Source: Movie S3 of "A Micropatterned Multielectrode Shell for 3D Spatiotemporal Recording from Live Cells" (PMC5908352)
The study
The authors build microscopic self-folding grippers ("shells") with four arms, each carrying a gold electrode. When a sacrificial copper layer dissolves, the arms fold inward around cells lying on top. They test the devices with primary ventricular cardiomyocytes from 2-day-old Wistar rats, seeded on fibronectin-coated chips.

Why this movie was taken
It is part of the check on cells held inside a shell, as opposed to the surrounding monolayer; the two are separated by changing the focal plane. Cells were loaded with the calcium indicator Fluo-4 AM (green, brighter when cytosolic calcium rises) after 3 days in vitro. Excitation 488 nm, emission above 516 nm, upright fluorescence microscope. Single panel; no labels mark the shell or individual cells. No stimulation is mentioned. Frame interval, duration and scale bar are not given; open shells in the study measure 52 to 170 µm panel to panel.

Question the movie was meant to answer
What are the shape and calcium signal of cardiomyocytes inside a shell, and do they change over time?

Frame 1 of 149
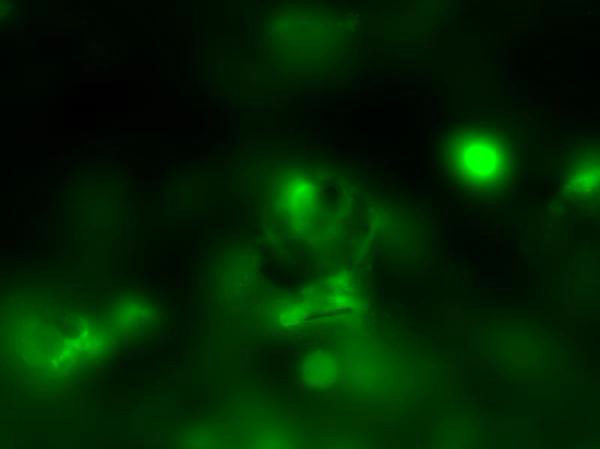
Neonatal rat ventricular cardiomyocytes, three days in culture, are being examined for whether they keep their shape and calcium handling while enclosed by a folded shell. Such cells commonly beat spontaneously: an action potential opens L-type calcium channels, the entering calcium triggers further release from the sarcoplasmic reticulum through ryanodine receptors, and the myofilaments contract until SERCA and the sodium-calcium exchanger clear the calcium. Neonatal cells have few T-tubules, so they lean more on entry across the surface membrane than adult cells do. Gap junctions pass excitation between touching neighbours. Fluo-4 should therefore brighten across a cell with each beat, and a confined cell that still cycles calcium should flash.

The shell is probably the central structure, where a rounded, dye-loaded cell mass is in focus among dark edges that look like folded arms, with more cell material beside a dark slit. Most monolayer cells lie at another depth and appear only as haze. Their esterases have evidently trapped dye, but one frame cannot separate resting from peak calcium. The very bright round cell outside the shell may be calcium-overloaded and dying, or simply thick and heavily loaded, since Fluo-4 intensity also depends on dye content and thickness.

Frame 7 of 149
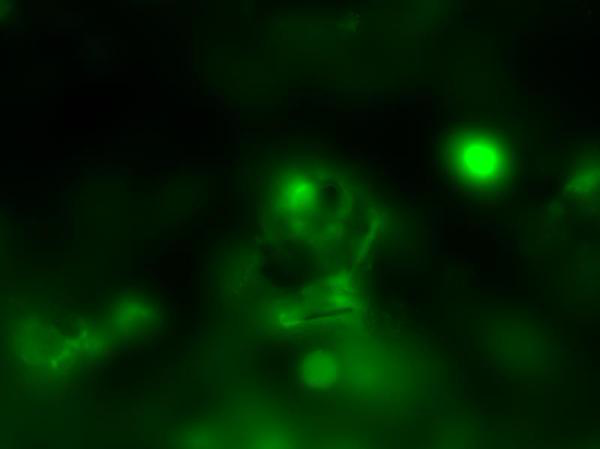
Most of the cardiomyocytes are clearing calcium from their cytosol, so frame 1 probably caught them near the peak of a transient. Fluo-4 falls progressively in the cell mass inside the presumed shell, especially in the lower part of its brightest cell and the material beside the slit, and over the same frames in the cluster outside and in hazy cells of the monolayer. The hazy cell above the shell loses about half its signal by frame 7, the outside cluster somewhat less.

SERCA pumping calcium back into the sarcoplasmic reticulum, with sodium-calcium exchange, would produce such a decay. Bleaching or a lamp change is unlikely, because the small round cell below the shell stays steady; it is probably not cycling calcium. The very bright round cell also holds, but its signal is saturated.

Not every region is in step: the rim of the brightest cell's neighbour peaks only near frame 4, and the thin strip along the shell's right edge is already gaining signal slightly. A shared beat, perhaps through gap junctions, could explain why so many enclosed and outside cells decline together, but the exceptions weaken it and one decay cannot prove coupling. The mass keeps its outline, so no contraction or relaxation can be read from it.

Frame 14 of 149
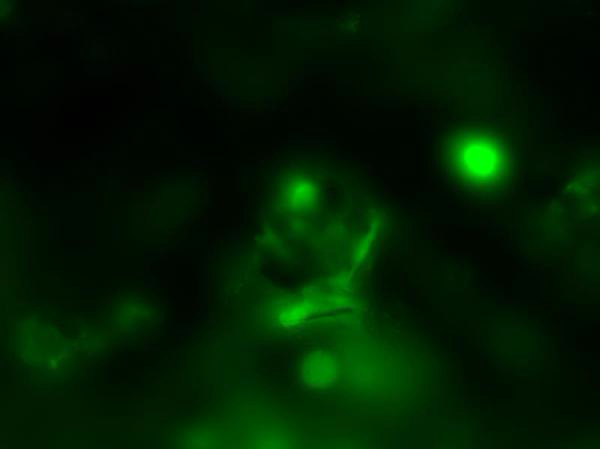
Part of the cell material in the shell has begun a new calcium rise while its neighbours are still clearing calcium. Fluo-4 increases first beside the slit, clearly by frame 11. The thin strip along the right edge, which had been gaining slowly, then strengthens, and by frames 12–14 a band appears beside the dark gap on the left. The brightest enclosed cell keeps dimming, the rim of its neighbour fades, and the cluster outside keeps falling.

This staggered order suggests separate cells, or processes squeezed along the arms, releasing calcium on their own schedule. A slow calcium wave, with ryanodine receptors recruiting their neighbours, is possible, but without a frame interval it cannot be told from delayed, weakly coupled beats. The small round cell stays sharp and steady, arguing against refocusing or a lamp change.

Enclosed and outside cells therefore do not all fire together, and the edge strips are probably dye-loaded cell material, not merely shell edges gaining contrast.

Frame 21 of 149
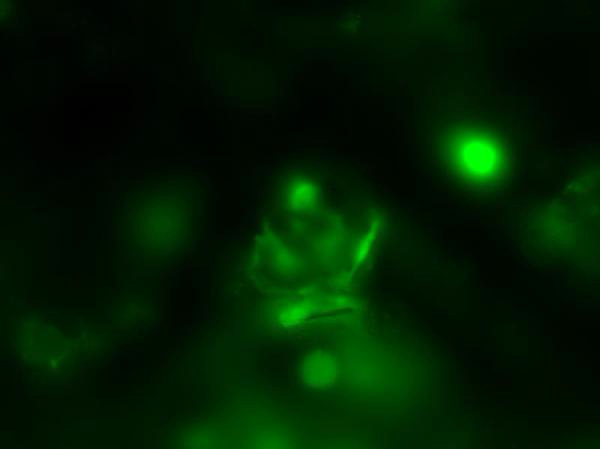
A calcium rise is spreading through the shell's left side, and its form looks more like a wave than a beat. The band noted at frame 14 widens from the outer edge inward, then follows the lower rim by frames 19–21 until the formerly dark gap is largely filled. That gap was therefore probably cytoplasm still low in calcium, not empty space. Excitation by an action potential should raise calcium nearly everywhere in a cell at once, and faster than it is cleared. A front advancing over several frames fits ryanodine receptors triggering their neighbours, though slow spread between small cells remains possible.

The enclosed cell material on the right also brightens, mainly by frames 20–21, while the slit material and right strip stay high. Outside, hazy cells on both sides of the shell begin rising around frames 16–17, as the left cluster's nearer lobe keeps clearing calcium. Activity is thus staggered in the monolayer too, so the shell need not be its cause.

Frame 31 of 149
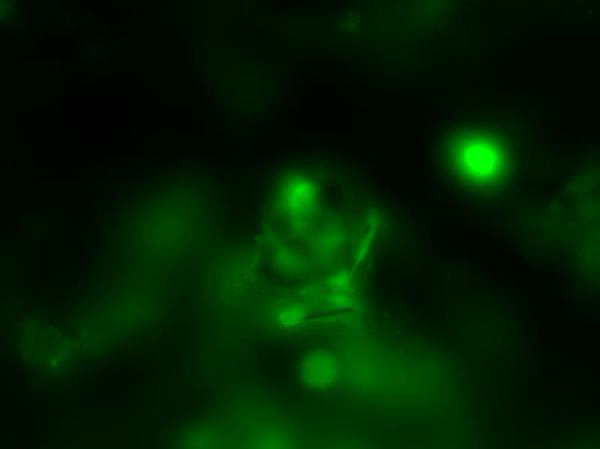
A calcium pulse is now travelling through the enclosed mass, rising at one end while being cleared at the other. From the left band and the patch right of centre, Fluo-4 reaches the upper part of the centre around frames 23-24, the lower side of the brightest enclosed cell by about frame 25 and its top by frame 28. The brightest cell's second rise therefore looks invaded from the centre rather than started by that cell, though closely timed separate releases would look similar. In the left band, signal fades along the outer edge and lower rim by frames 28-31 and the dark gap begins to return, supporting the idea that it is cytoplasm cycling calcium. Material where the right strip meets the slit brightens last, as the strip itself dims.

The monolayer does the same. A rise in the hazy cell left of the shell elongates toward the left cluster, faintly reaching its nearer lobe by frames 28-31 as its origin dims slightly, and a new glow appears beside the shell over the same frames.

The enclosed pulse takes about 14 frames from the left edge to the top of the brightest cell, long enough for its origin to start clearing, whereas a conducted action potential normally crosses such short distances in a small fraction of a transient. Regenerative ryanodine-receptor release, probably from heavily loaded stores, therefore fits better than a coordinated beat. Where cells meet is unresolved, so transfer between them remains a guess.

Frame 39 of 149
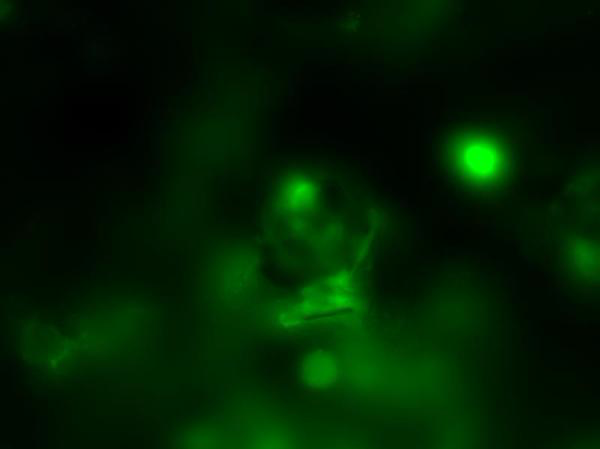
The enclosed cells are finishing one calcium pulse at different times, with clearance now dominating in most of the mass. Fluo-4 falls steadily through the left band and then the centre, and the right strip keeps dimming, while the slit material fills in from its junction with that strip as its far end fades. The brightest cell, last to be invaded, holds its rise longest, losing signal mainly along its lower side. Its neighbours' clearance suggests that SERCA and sodium-calcium exchange are working there; its slower fall may reflect its later start, continuing release or simply greater thickness.

The monolayer supports the travelling-pulse reading. Left of the shell, the hazy cell clears at its origin while signal persists near the left cluster, where a thin process brightens. Another rise advances from above the shell toward that cleared region, and on the far right a broad glow gives way to a compact one farther along. The enclosed mass keeps its outline, so no clear contraction accompanies these pulses.

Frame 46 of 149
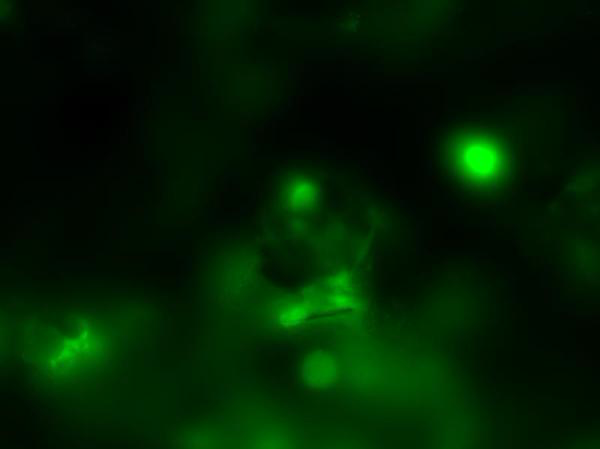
The left monolayer cluster has now started its own calcium rise, following the pulse in the hazy cell between it and the shell. Fluo-4 increases along the branched process from about frames 40-41, first in its lower part, the end farther from the shell, and then into its upper fork. By frames 44-46 a surrounding glow shows that deeper cell material is involved, while the lobe nearer the shell slowly dims. A pulse handed on directly through that lobe would be expected to reach the fork first, so this order argues against it. The hazy cell's pulse had faintly reached the lobe by frames 28-31, so slow transfer of calcium or IP3 through deeper cells remains possible, as does a separately timed release.

Inside the shell, the far end of the slit material brightens again, about 12 frames after its junction with the right strip, as expected if that pulse has travelled along it. The strip, centre and brightest cell continue to dim, so clearance outweighs release there. The compact glow on the far right also fades, while the small round cell stays steady. Enclosed and outside cells therefore still cycle calcium at comparable, slow rates, without a common beat.

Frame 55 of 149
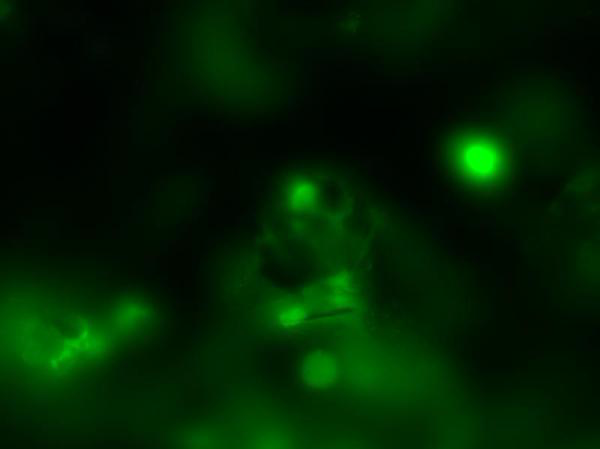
The left cluster's calcium rise is spreading in two directions from the branched process. Fluo-4 increases in the broad cell region beyond the process and, from about frame 49, in the lobe nearer the shell, which becomes a compact peak by frames 53-55 as the process itself begins to dim. The lobe had fallen from its frame 1 level by about frame 20, so it has had some 30 frames for SERCA to refill its stores and its ryanodine receptors to leave refractoriness. The outward spread fits regenerative release better than a synchronous beat, and part of it now runs toward the shell.

Elsewhere, the hazy cell above the shell gains calcium, while a glow beyond the very bright round cell peaks around frames 51-53 and declines. Inside the shell, the right strip and slit material keep clearing. A small release appears at the centre's upper right edge around frames 48-50, and a faint streak at the left region's upper outer edge around frames 52-53 fades without spreading, as if it failed to recruit its neighbours. A faint rim and surrounding glow beside the brightest cell at frame 55 may mark another enclosed rise starting, though light from deeper cells could contribute.

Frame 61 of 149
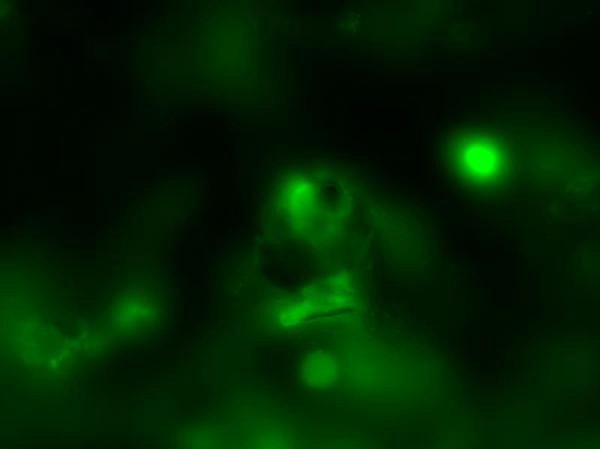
The enclosed cells have begun another calcium rise, and it enters the brightest cell from its neighbour. Fluo-4 strengthens first in the neighbour's rim at about frame 55, around a persistently dark core that may be a vacuole or an area excluding dye, then in the brightest cell by frame 58, and reaches the centre by frames 59-60. The brightest cell's previous rise peaked near frame 30, so it can release again after roughly 30 frames; because that pulse came from the centre and this one comes from the other side, the interval may reflect its recovery more than a pacemaker inside it. The slit material also fills in between its two bright ends, but the left gap stays dark, though it preceded the brightest cell last time. The order of the enclosed regions is therefore not fixed.

Outside, the branched process and broad region of the left cluster clear calcium while the nearer lobe stays high. From about frame 58 a new signal appears just beyond the lobe and stretches faintly up the hazy cell left of the shell, as if the cluster's pulse were passing outward, opposite to the hazy cell's first pulse; out-of-focus light makes the contact uncertain. A hazy cell right of the shell also rises. The enclosed mass keeps its outline.

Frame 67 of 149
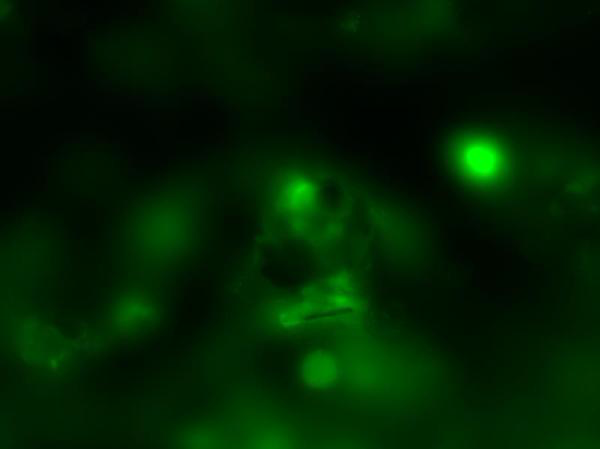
The hazy cell left of the shell is mounting a second calcium rise, and this time the pulse seems to arrive from the left cluster. Fluo-4 leaves the region beside the cluster's nearer lobe, runs along the cell as a faint streak, then builds at its upper, shell-facing end into a compact peak by frames 65-67 and begins to spread toward the shell. Its first pulse ran the opposite way, from that upper end toward the cluster, so calcium release can cross this cell in either direction. The two rises are about 43 frames apart, longer than the roughly 30 for the brightest enclosed cell. Different recovery times would suit separate release sites with their own store refilling, although this pulse may have been triggered from outside. The cluster itself keeps clearing calcium, its lobe most slowly.

Above the shell, the hazy signal fades as a fainter glow appears farther left, consistent with another travelling pulse. Enclosed cells are now mostly clearing calcium: the brightest cell's lower part, its neighbour's rim and the slit material all dim, while the left gap stays dark, so this enclosed rise has not visibly invaded that region.

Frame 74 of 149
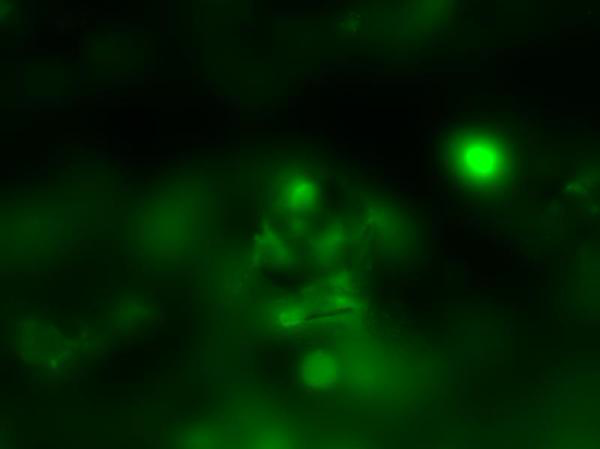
Calcium is rising again in the shell's left side, so the dark gap is cytoplasm that recovers and fires repeatedly. By frame 71 Fluo-4 marks a short streak at the gap's upper outer edge, which lengthens and widens into a wedge by frame 74, leaving the lower part dark. The previous full rise here began around frames 12-14, so this region waited nearly 60 frames, about twice as long as the brightest cell. The signal again starts near the outer edge, where the small release around frames 52-53 died out, suggesting a preferred release site there rather than late invasion from the centre. Material right of centre brightens slightly earlier, from frame 69, and its signal moves outward to the shell's upper right corner by frames 72-74. The brightest cell and its neighbour's rim keep clearing calcium and are not invaded from either side, as expected if they are still refractory. The slit's far end starts to rise by frame 74.

Left of the shell, the hazy cell's second pulse is now fading, and the cluster's nearer lobe keeps dimming. A diffuse glow beside the shell's left edge by frames 73-74 may be the pulse continuing into deeper cells, or a separate rise there.

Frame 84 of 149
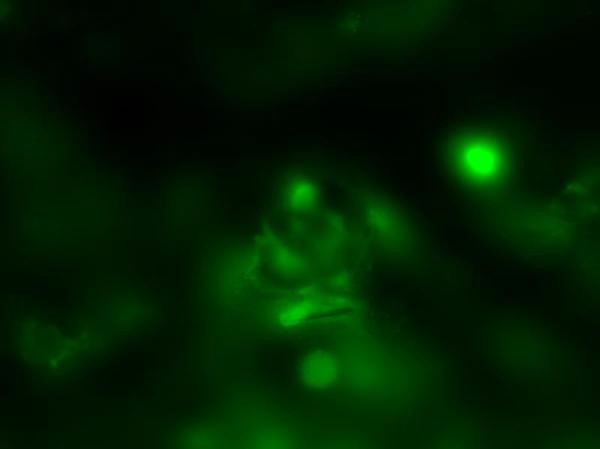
The calcium pulse in the shell's left side is following nearly the same path as its previous one: from the upper outer edge inward, then around the lower rim. Fluo-4 fills much of the dark gap and reaches the lower rim by about frames 76-77, so crossing takes roughly 4-5 frames, as before. A repeated route and pace suggest a fixed initiation site feeding regenerative ryanodine-receptor release, although a fixed chain of small coupled cells could do the same.

The pulse that left the patch right of centre appears to continue into a cell just outside the shell's upper right corner, where signal climbs steeply to about frame 80. A separate small release then appears along the centre's upper edge by frames 81-84 and creeps toward the brightest cell. In the slit material the far end is bright by frame 76, and signal extends along the slit toward the right strip by frames 81-84.

The glow beside the shell's left edge keeps strengthening, supporting a rise in deeper cells there. The hazy cell farther left clears, and the left cluster stays low. A rise also starts beneath the very bright round cell, in a different region from the glow that peaked beyond that cell around frames 51-53, so monolayer regions keep firing one by one.

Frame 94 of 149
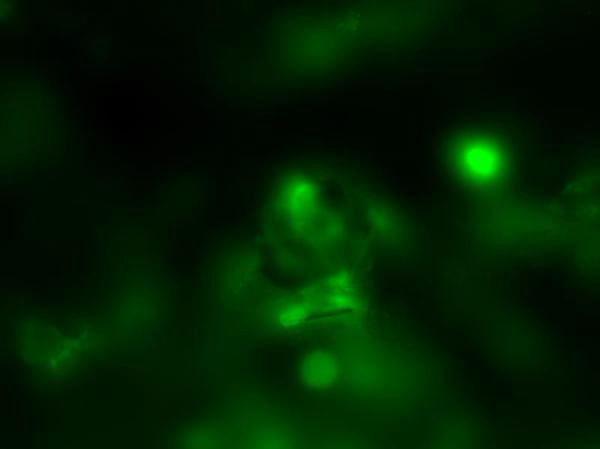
The brightest enclosed cell has released calcium for a third time, again after roughly 30 frames. The small release along the centre's upper edge reaches its lower side by frames 84-86, Fluo-4 fills the cell by about frame 88, and signal then sweeps down into the centre by frames 89-91. The cell has now been entered from a different neighbour each time yet keeps its interval, so recovery of its stores and ryanodine receptors may set the rhythm more than a fixed start point. The left side, on its slower cycle, meanwhile clears from its lower rim inward, and the gap darkens again, so the two regions keep independent rhythms despite lying side by side.

In the slit material, the end beside the right strip brightens around frames 86-88, completing a pulse that left the far end near frame 74. Around frames 29-41 the pulse ran the other way, so this material conducts release in both directions.

Outside, signal rises between shell and left cluster by frame 88 and shifts downward past the cluster's lobe, which brightens only slightly. The branched process follows by frames 92-94, again from its lower end. Transfer through deeper cells is possible, but coincidence remains so too. Cells above the shell also rise, again out of phase.

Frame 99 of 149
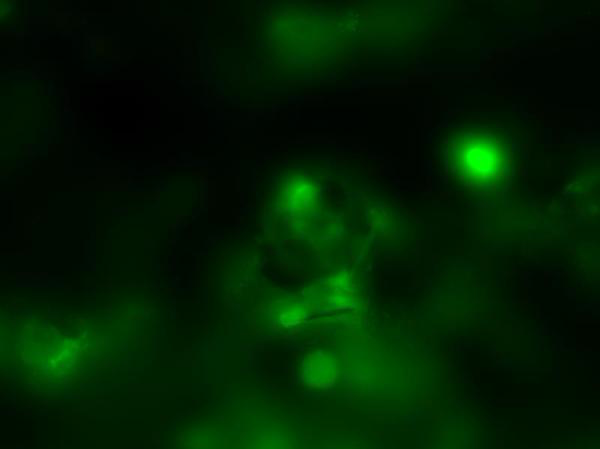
The left cluster is firing its second calcium pulse. The branched process brightens steadily through frames 95-99, first in its lower part and then toward the fork, along with the broad cell region beyond it. Its previous rise began near frames 40-41, so it has released again after about 52 frames. The glow between shell and cluster clears at its shell-facing end over the same frames, and the lobe nearer the shell stays low. A rise in neighbouring cells has now preceded the cluster twice, but on both occasions the process fired first at the end farthest from the shell. A release site there, paced by its own recovery, explains that order more simply than hand-over through the lobe, though transfer through deeper cells cannot be excluded.

Inside the shell, the brightest cell stays high in its upper part as its lower part and the centre clear. The left gap is dark again, and the thin right strip begins to brighten by frames 98-99. The glow beneath the very bright round cell fades as another appears right of the shell, so cycling remains staggered inside and out.

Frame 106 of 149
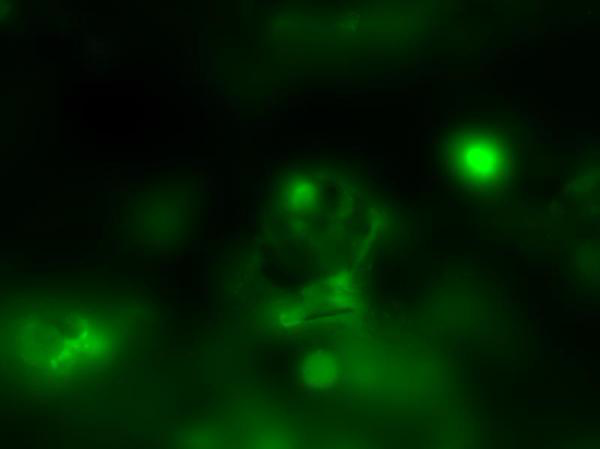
The left cluster's second calcium pulse is spreading through the branched process but has not yet reached the lobe nearer the shell. Fluo-4 climbs from the lower part into the upper fork by about frame 101 and peaks there near frame 106, with the broad region beyond. In the first pulse the lobe followed the lower process by about eight frames; by frame 106 a similar delay has passed and the lobe is still low. Process and lobe are therefore not locked to one trigger, and weak coupling or different recovery between them would explain the delay.

The hazy cell left of the shell begins a third rise, about 43 frames after its second. It starts at its upper, shell-facing end, as in its first pulse and unlike the second, which seemed to come from the cluster.

Inside the shell, the brightest cell and centre clear calcium while the right strip brightens along its length and the neighbour's rim rises around its dark core. The rim's rise stays local and does not enter the brightest cell, which released only about 18 frames earlier and is probably refractory. Release there remains staggered, with no visible contraction.

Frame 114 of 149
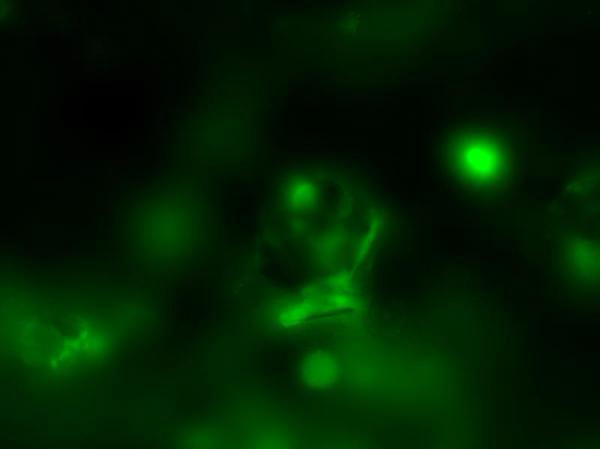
The enclosed cells are starting another staggered round of calcium release on the right and along the slit, while regions on slower or later schedules stay quiet. Fluo-4 keeps rising in the right strip. A patch right of centre follows by frames 113-114, about 45 frames after its last rise. In the slit material the middle rises first, near frame 108, then the end beside the strip by about frame 111 and the far end by frames 112-113. Release that starts in the middle and spreads both ways fits this order, so the slit material evidently has no single starting end. The left gap is still dark, as its nearly 60-frame cycle predicts, and the brightest cell has not re-fired.

Outside, the left cluster clears calcium as the hazy cell between it and the shell strengthens but stays separate from it. The signal above the shell fades while a glow appears nearer that hazy cell from frame 109, resembling the route seen around frame 39. On the far right, a compact rise again succeeds a fading broader one. Such repeated paths suggest fixed release sites or stable cell contacts.

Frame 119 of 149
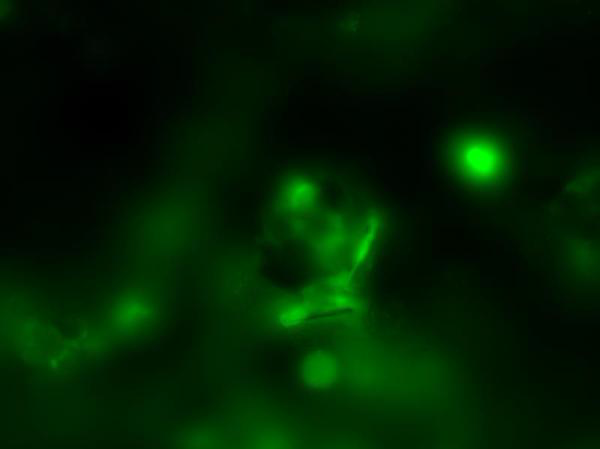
The brightest enclosed cell is starting a fourth calcium release, again about 30 frames after its last. Fluo-4 spreads from the patch right of centre to the centre's upper edge by frames 117-118 and widens across the brightest cell by frames 118-119, while the right strip climbs further. Release on the right may therefore have triggered the cell once it had recovered, though the two could be separately timed. The left gap stays dark. In the slit material both ends stay high while the middle starts to dim.

Outside, the lobe of the left cluster nearer the shell fires at last, about 65 frames after its previous rise. A faint extension from the cluster at frame 114 becomes a compact peak by frames 117-119, as the process and the hazy cell clear calcium. It lags the process by roughly 15 frames, about twice as long as in the first pulse. Signal also bridges the lobe and the hazy cell by frames 116-118, so the trigger could have come from either side. A glow beside the shell's left edge also returns, after about 45 frames.

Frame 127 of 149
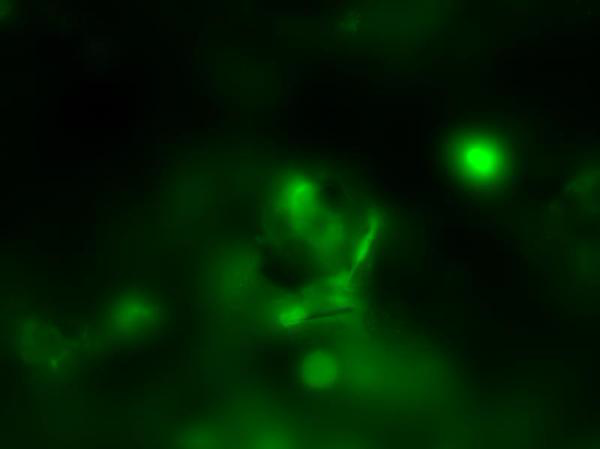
The brightest enclosed cell and the centre now form one calcium-rich band, filled from both sides. Fluo-4 is already high right of centre when the brightest cell fires near frame 119; the stretch of centre between them fills by about frames 120-121, and the centre peaks near frame 123, before the brightest cell does at frames 126-127. The pulse is therefore probably a meeting of release from the right and from the brightest cell, not simply an outflow from that cell. By frames 124-127 the patch right of centre, the right strip and the slit end beside it are clearing. The roughly 30-frame interval still suits recovery of stores and ryanodine receptors.

The left gap stays dark beside this pulse, although some 56 frames have passed since it last began to rise. It is thus close to due yet has not been invaded, so that region is probably poorly coupled to the centre.

Outside, the glow beside the shell's left edge strengthens steadily as the hazy cell farther left clears, and the branched process fades while the lobe beside it stays high. Different recovery clocks thus persist on both sides of the shell, and the enclosed mass still shows no clear contraction.

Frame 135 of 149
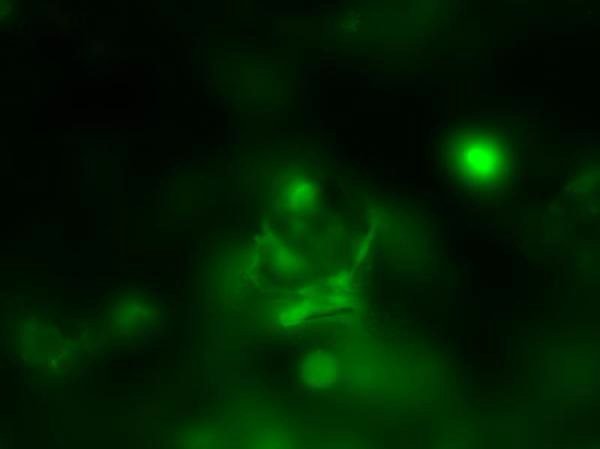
The enclosed left region has fired a third calcium wave, about 57 frames after its second. Fluo-4 appears as a faint streak at the gap's upper outer edge by frame 128, widens inward into a wedge by frames 130-131, and outlines the lower rim by about frames 132-134. The same start, route and crossing of roughly 4-5 frames on three occasions strongly suggest a fixed release site whose interval is probably set by store refilling and ryanodine-receptor recovery. That interval is close to two cycles of the brightest cell, so this region might follow every second pulse there, but their relative timing has drifted, which favours independent clocks.

Just as the wave reaches the lower rim, the middle of the slit material brightens, near frame 132, followed by its strip end by about frame 135. The wave may have continued into it, though that material has also started on its own before. The brightest cell meanwhile clears calcium from its lower part and the centre, and is not re-entered; the right strip dims.

Outside, a hazy cell right of the shell rises as the left cluster's lobe fades.

